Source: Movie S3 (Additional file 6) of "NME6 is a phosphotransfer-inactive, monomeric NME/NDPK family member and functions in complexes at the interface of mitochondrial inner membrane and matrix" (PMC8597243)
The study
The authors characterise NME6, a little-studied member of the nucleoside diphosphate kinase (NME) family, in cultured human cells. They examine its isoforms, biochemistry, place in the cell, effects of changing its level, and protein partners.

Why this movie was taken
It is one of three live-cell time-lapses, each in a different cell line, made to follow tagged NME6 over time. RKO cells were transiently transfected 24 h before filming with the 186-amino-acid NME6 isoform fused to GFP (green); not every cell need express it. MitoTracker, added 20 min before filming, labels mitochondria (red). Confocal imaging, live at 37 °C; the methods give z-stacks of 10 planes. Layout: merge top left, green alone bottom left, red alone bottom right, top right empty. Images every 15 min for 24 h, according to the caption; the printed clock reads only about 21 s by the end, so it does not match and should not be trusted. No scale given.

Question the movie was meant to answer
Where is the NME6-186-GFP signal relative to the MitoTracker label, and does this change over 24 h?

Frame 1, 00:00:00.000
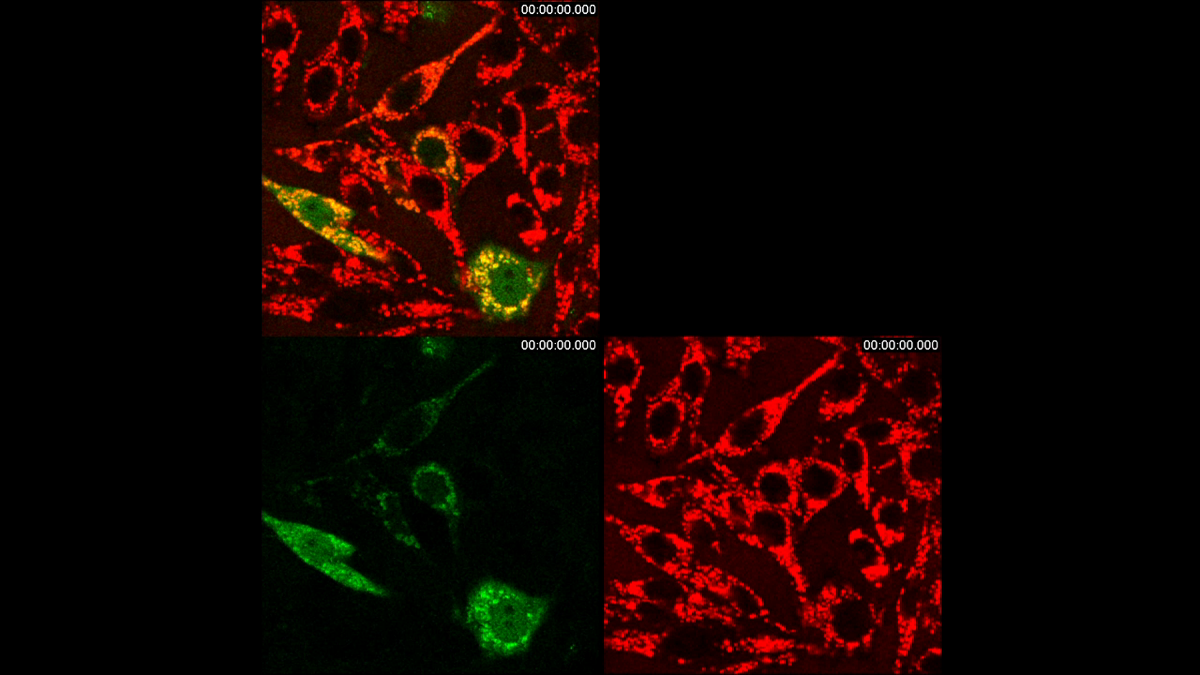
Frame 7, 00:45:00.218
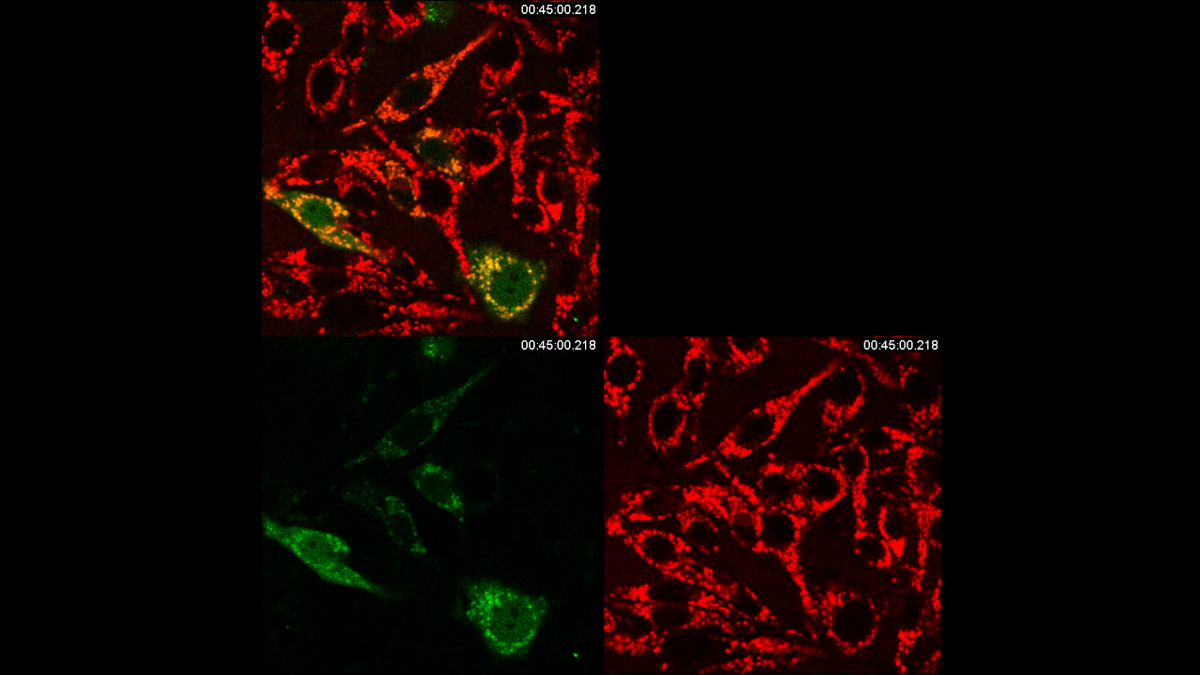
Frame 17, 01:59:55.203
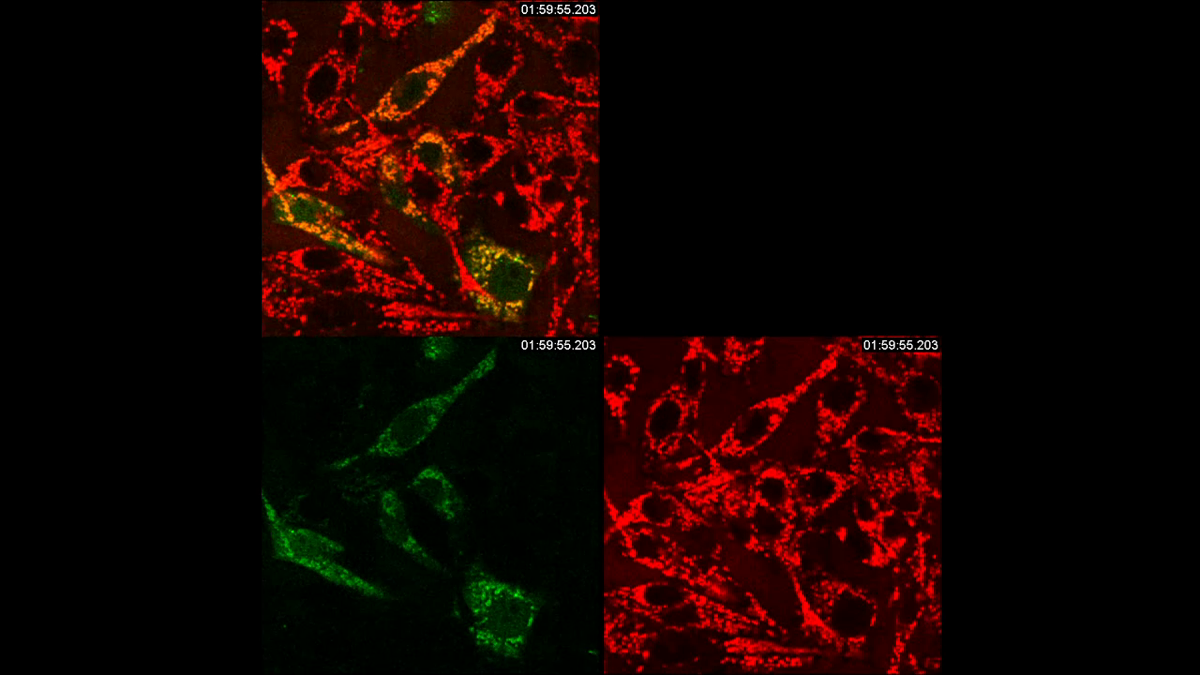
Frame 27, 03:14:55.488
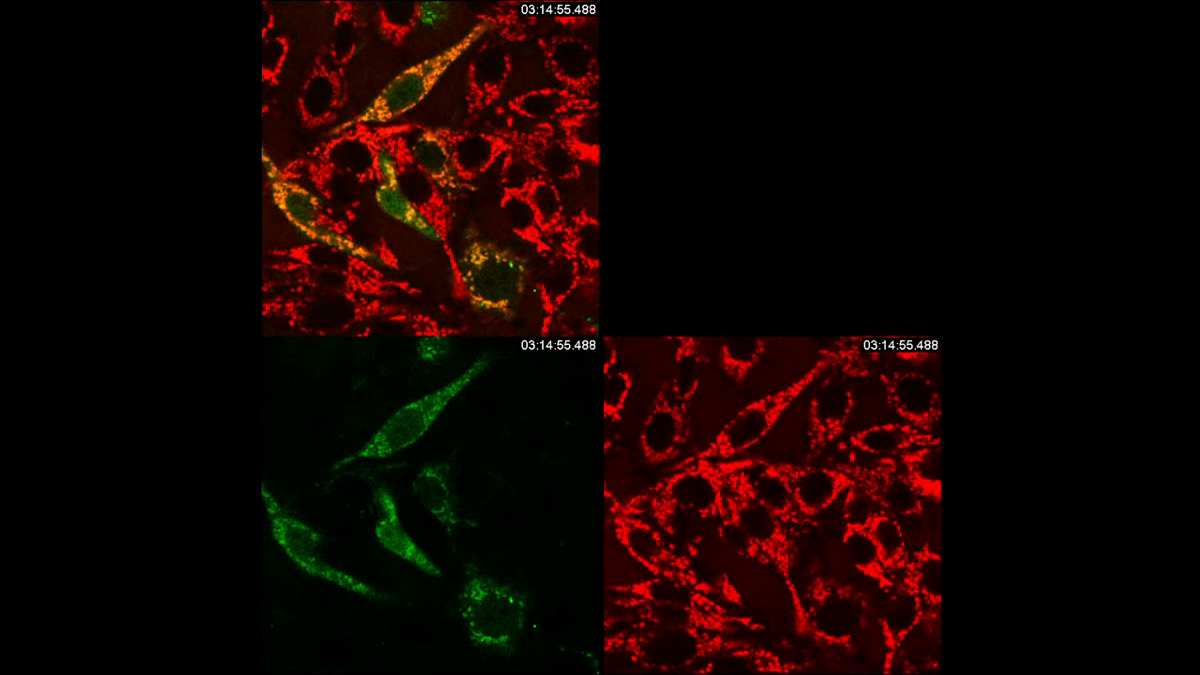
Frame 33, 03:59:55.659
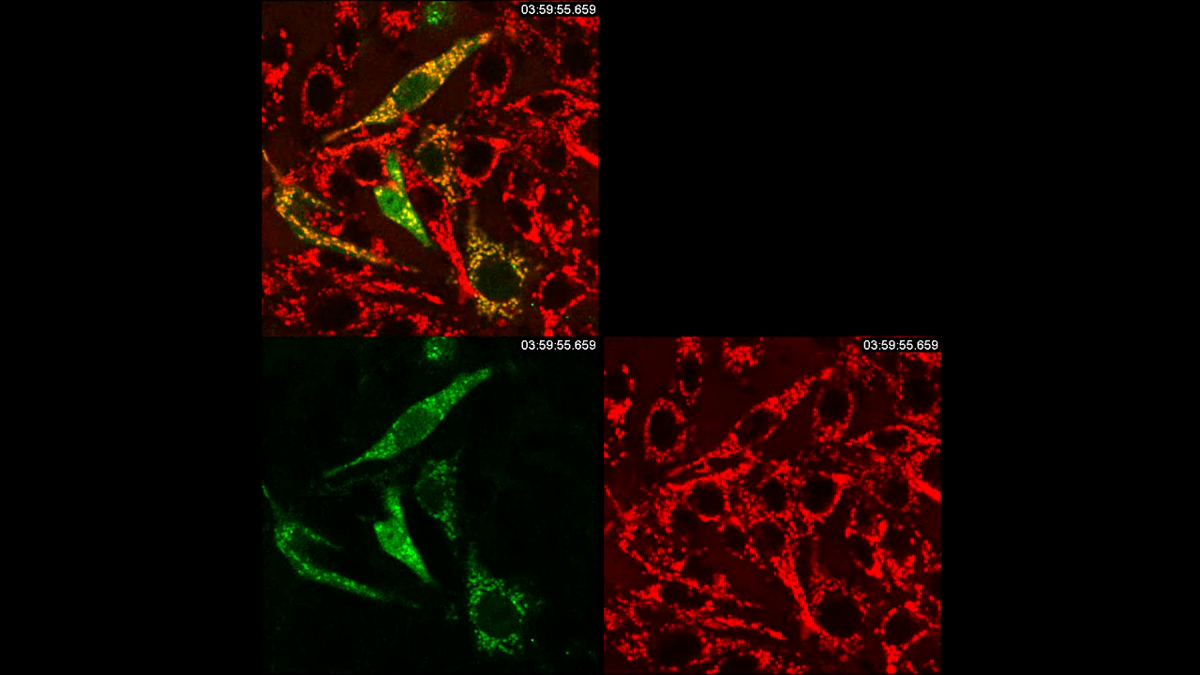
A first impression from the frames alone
Each expresser loses its diffuse NME6-GFP pool on its own schedule while the mitochondrial pool persists. Seen: the large expresser's nuclear haze falls over the first 4 h. The tapered cell's haze rises to about 5 h and is gone by about 13 h. The strongest cell's haze falls relative to its granules only after about 12 h. Granules stay labelled throughout. One cell clears while another fills, so a field-wide bleaching or detection change cannot explain it. Inference: the extramitochondrial fusion may be selectively degraded, or imported once synthesis slows after a transient expression pulse. A two-pool lifetime difference would be a testable property of NME6.

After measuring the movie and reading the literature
Tagged NME6 outside mitochondria comes and goes
In 12 living cells making a fluorescent version of the mitochondrial protein NME6, the part outside mitochondria faded within hours in every cell and filled up again in three, while the mitochondria stayed labelled.

What cannot be settled comes first: no free GFP, no other matrix GFP, no synthesis block and no proteasome or import inhibitor were filmed, and only one rendered view exists. So the behaviour is seen; its mechanism is not.

NME6 is a mitochondrial matrix protein. The paper uses three 24 h movies to say that NME6-GFP stays with mitochondria. Mitochondria do stay labelled, but a second pool fills cytosol and nucleus, and it is not stable.

In RKO, five of five tracked cells show a fall of nuclear haze. The large cell drops from 64 to 8 grey levels in 6 h, while the tapered cell in the same field climbs from 6 to 57 and later falls to 7. The strongest cell rises to about 140, falls to 45 at 16-17 h, then refills to 118. The first reader missed this refill, so 'each expresser loses its pool' is too strong. Opposed timing excludes bleaching or gain as the main cause; the refill survives correction for focus-like steps, which are real.

It repeats in both other movies: four of four MDA-MB-231T cells and three of three HeLa cells clear, and two MDA-MB-231T cells refill. Altogether 12 of 12 cells fall and 3 of 12 refill. Ten of 11 fitted falls have apparent half-lives of 1.0-3.9 h, one 5.6 h.

My reading, inferred, is that the haze is newly made, unimported fusion following each cell's plasmid expression. Cells with more haze over time end with relatively brighter granules (Spearman 0.83, n=11), as partial import predicts. Yet in 12 of 12 falls granules gain no more than 21% of the smooth signal lost, which leans towards degradation. Two results temper this: summed granule signal itself falls in 8 of 12 episodes, so the mitochondrial pool is not constant, and an import term barely helps the model in MDA-MB-231T or without the strongest RKO cell. Unmeasured bleaching and volume prevent a true balance. The early fall in 10 of 12 cells may partly reflect dye labelling and medium change.

The paper's text reports only stable localisation. Figure 5 shows dark nuclei at 48 h, and endogenous NME6 appears only in the mitochondrial fraction, so the haze is probably an overexpression effect. The nearest opened work shows unimported mitochondrial proteins degraded from the yeast nucleus; NME6 abundance is known to depend on mitochondrial RCC1L. What is left as new is the repeated filling and clearing of NME6-GFP in unperturbed human cells: a real, modest new case of a known kind.

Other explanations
1. Field-wide bleaching, gain or focus as main cause (0.05): against, neighbours move oppositely and haze refills in 3 of 12 cells; for, real focus-like steps exist, so small changes are unsafe.
2. Cell thickness or plane change (0.1 as main, likely contributes): for, cells round up and spread; against, nuclear haze falls relative to granules in the same image in 12 of 12.
3. Import as the main sink (0.3): for, rank correlation 0.83; against, granule gain no more than 21% of loss in 12 of 12, though that balance is imperfect.
4. Handling at time zero (dye, move to L-15) briefly lowering synthesis (0.35, compatible with the main reading): for, 7 of 7 S1/S2 nuclei and 3 of 5 RKO nuclei fall from the start, and two neighbouring S2 cells refill together from about 8-9 h; against, 2 of 5 RKO cells rise from 1-2 h.
5. Cleaved free GFP (0.1): for, fills nucleus and cytosol; against, free EGFP usually lasts about a day (established knowledge, not opened here).
6. Leak or death (under 0.05): cells stay attached with labelled mitochondria; some refill.
7. Generic overexpression of any mitochondrial GFP fusion, nothing special to NME6 (0.65, compatible with the main reading): untested, no control movie.

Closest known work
Nearest: PMC7993989 (opened). In yeast, unimported mitochondrial proteins such as Ilv2-GFP enter the nucleus and are degraded by the proteasome; cycloheximide chase shows E3 ligases set the precursor's lifetime and not the mature form's. Same: diffuse nuclear plus mitochondrial GFP, two pools of different lifetime. Differs: yeast, import blocked, degradation proven. Left as new here: unperturbed human cells, NME6, repeated filling and clearing in single cells.
PMC6013907 (opened): yeast intermembrane-space precursors, proteasome competes with import; other compartment.
PMC10505918 (opened) and review PMC11312278 (opened): NME6 is depleted when RCC1L is lost; no live two-pool kinetics.
PMC11395177 (opened): NME6 overexpression effects in tumour cells; passages read show no live localisation.
Search abstracts only: PMC12005277, PMC4942676, PMC8745001 (cytosolic quality control); PMC4547851 (bursty transcription).

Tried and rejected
Watershed outlines leaked and lost cells; replaced by nearest-nucleus zones. Rejected as sole causes: gain or focus steps, nuclear export. Import model: its advantage shrinks without the strong cell and in S2, so it is not used as proof. S1 elongated late rise rejected as a tracking slip; S2 upper-right late values noisy at the edge. The printed clock reads hours:minutes:seconds and reaches 24 h, agreeing with the caption; the background note of about 21 s is mistaken. Searches found no NME6 half-life or extramitochondrial clearance report; one search for a known NME6 screen paper did not return it.

